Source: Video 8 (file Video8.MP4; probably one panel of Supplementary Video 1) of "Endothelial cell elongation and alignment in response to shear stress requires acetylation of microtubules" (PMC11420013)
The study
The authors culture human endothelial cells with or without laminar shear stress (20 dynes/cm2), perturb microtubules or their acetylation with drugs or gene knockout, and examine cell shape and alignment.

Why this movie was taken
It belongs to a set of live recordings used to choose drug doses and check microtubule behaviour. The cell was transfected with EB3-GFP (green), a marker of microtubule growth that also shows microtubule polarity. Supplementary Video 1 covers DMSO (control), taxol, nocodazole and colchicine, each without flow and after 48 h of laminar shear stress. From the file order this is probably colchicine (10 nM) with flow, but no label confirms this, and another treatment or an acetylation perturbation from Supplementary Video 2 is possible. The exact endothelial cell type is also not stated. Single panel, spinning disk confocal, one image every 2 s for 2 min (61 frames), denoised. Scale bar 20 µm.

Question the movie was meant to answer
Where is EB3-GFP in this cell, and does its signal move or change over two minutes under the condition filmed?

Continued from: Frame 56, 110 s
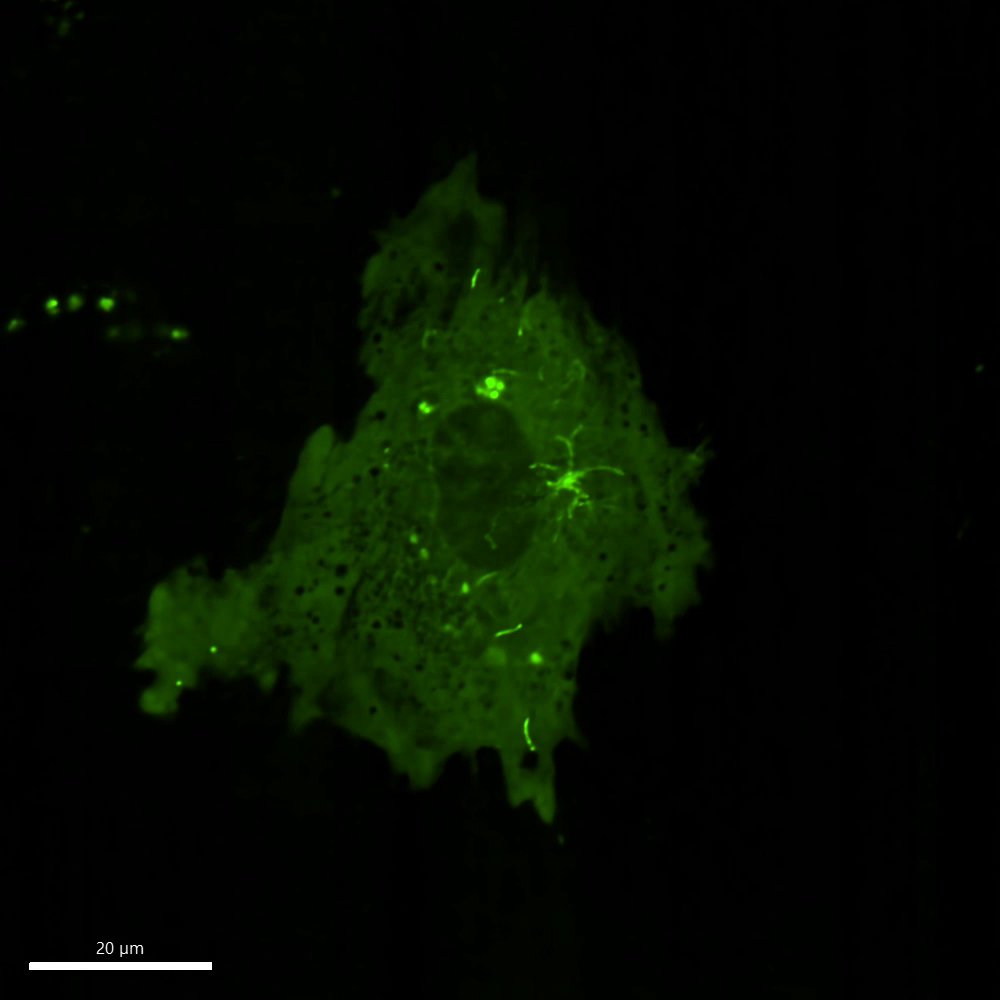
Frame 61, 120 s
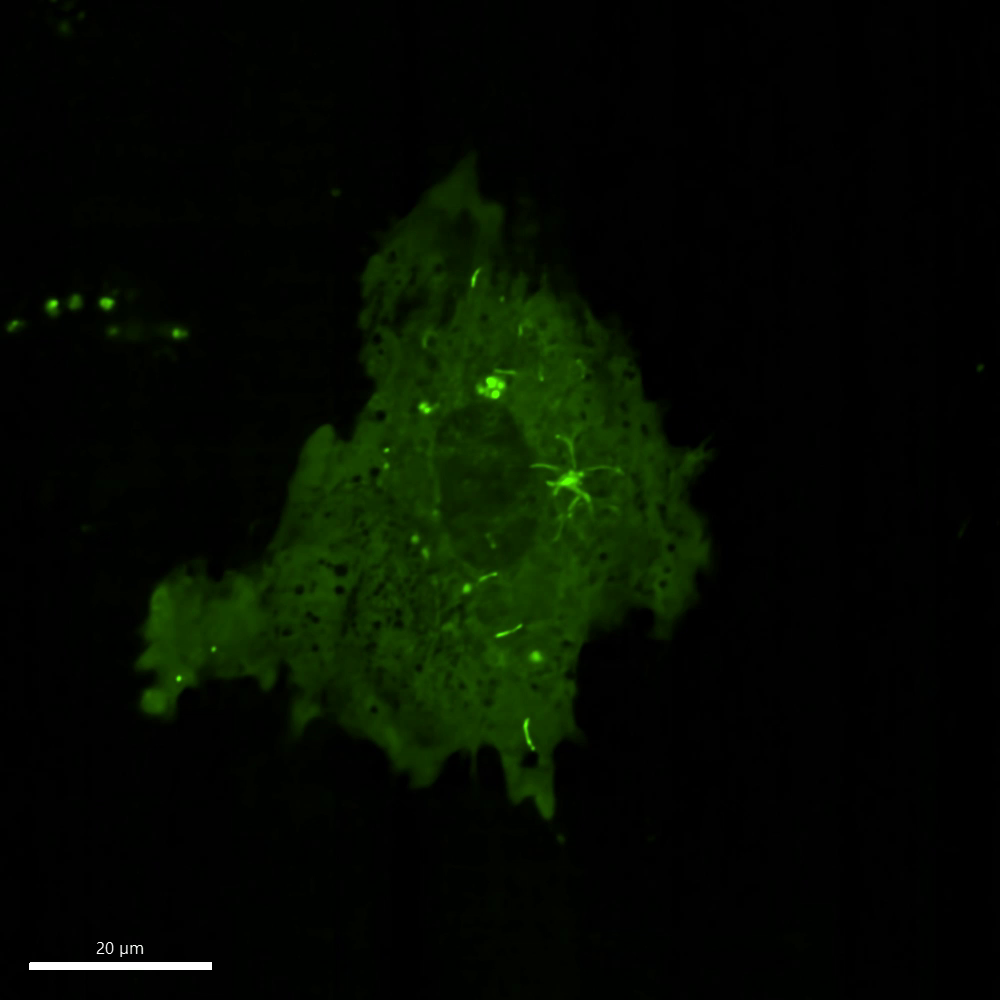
The surviving microtubules end the recording much as they began it: gathered at the hub, flexing, and without sustained plus-end growth. The longest arm's tip stays within about half a micrometre over these 10 s, when an untreated plus end would typically advance 2–3 µm. The upper arm loses most of its fork, leaving one clear curved arm, while the branches below the hub curl into hooks by 116 s and then spread again. The near-loop above the aster breaks into short visible pieces and the line over the nucleus breaks into two dots. Given earlier reappearances, tilting out of focus is likelier than disassembly.

Over two minutes, EB3 stays diffuse in the cytoplasm, on the aster and on isolated segments, most of which hold their positions. Drug-suppressed tubulin addition, with a few stable remnants coated by EB3, probably explains this. Slow or brief growth remains possible. The treatment is colchicine with flow according to the study's labelled composite, but one cell cannot show what flow contributes.

The cell edge has been busier than the microtubules. The lower process is about 4 µm shorter than at the start, the aster-side margin has advanced 2–3 µm and ruffled, and the opposite process carries a rounded, bleb-like knob.

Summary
Endothelial microtubules normally grow from the centrosome and other sites, with EB3 marking their plus-end caps as moving comets. Here that array is reduced to a small aster beside the nucleus, isolated curved segments and mostly diffuse cytoplasmic EB3-GFP from 0 s onward. The aster's arms loop by 30 s, separate by 62 s, gather into hooks by 94 s and spread by 120 s, probably bent by motors or cytoplasmic forces. No comet stream appears, whereas the study's control cell under flow is filled with comets moving at about 0.35 µm/s. One segment beneath the nucleus extends from under 2 to about 3.5 µm between 16 and 44 s, then holds or recedes; slow growth or focus could explain this.

The hub drifts about 1 µm, in step with the nucleus and perinuclear bodies. The longest arm's tip moves 1.2 µm, little more than the hub, so that arm gains at most half a micrometre, and only transiently. The cell edge changes more: the lower process retracts about 4 µm throughout the recording, leaving a fixed nub behind, and the aster-side margin advances 2–3 µm by 94 s, then ruffles. Colchicine probably limits tubulin addition, leaving resistant, EB3-coated remnants.

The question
This movie answers the question largely. EB3-GFP is diffuse in the cytoplasm, about a third weaker over the nucleus, and concentrated on the juxtanuclear aster and isolated segments; the bright round bodies are probably vesicles or aggregates (0 s). Its signal does change: aster arms bend and rearrange (30, 62, 94 and 120 s), and the perinuclear structures drift slowly together. It does not travel as comets, and the lowest bright segment stays about 4 µm long and in place from 0 to 120 s. Total EB3 brightness rises about 1.6-fold by 62 s, equally in nucleus and cytoplasm and partly in puncta outside the cell, so focus or illumination is the likelier cause. Location and absence of sustained normal growth are clear; slow growth is unresolved. The study's labelled composite identifies colchicine with flow. Its static colchicine cell keeps many long EB3-coated filaments, so with single cells neither drug nor flow can be given sole responsibility.

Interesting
1. The lower process retracts about 4 µm while the aster-side edge advances 2–3 µm and a rounded knob bulges from the opposite process. In other cells, microtubule loss releases GEF-H1 and activates RhoA contraction (PMC7399486), which could act here. Edge changes: confident; mechanism: a guess. Test with ROCK inhibition, GEF-H1 depletion and a myosin reporter.

2. The nucleus, aster and perinuclear bodies drift together about 1 µm toward the advancing edge, while the uppermost and lowest segments stay nearly still. This could mean that actomyosin moves a mechanically linked central region while peripheral remnants are held elsewhere. Confident of the drift; unsure of the linkage. Track nucleus, centrosome and actin together, then inhibit myosin or disrupt LINC complexes.

3. EB3 coats whole segments, some far from the aster. These could be stabilised, non-centrosomal microtubules, perhaps capped by CAMSAP2, which stabilises such microtubules in endothelial cells (PMC5898915), or polymer coated by overexpressed EB3. Fairly sure of the pattern, not its cause. Compare low or endogenous EB3 expression, label tubulin, and stain for acetylated tubulin and CAMSAP2. Photobleaching segments would show whether EB3 exchanges.

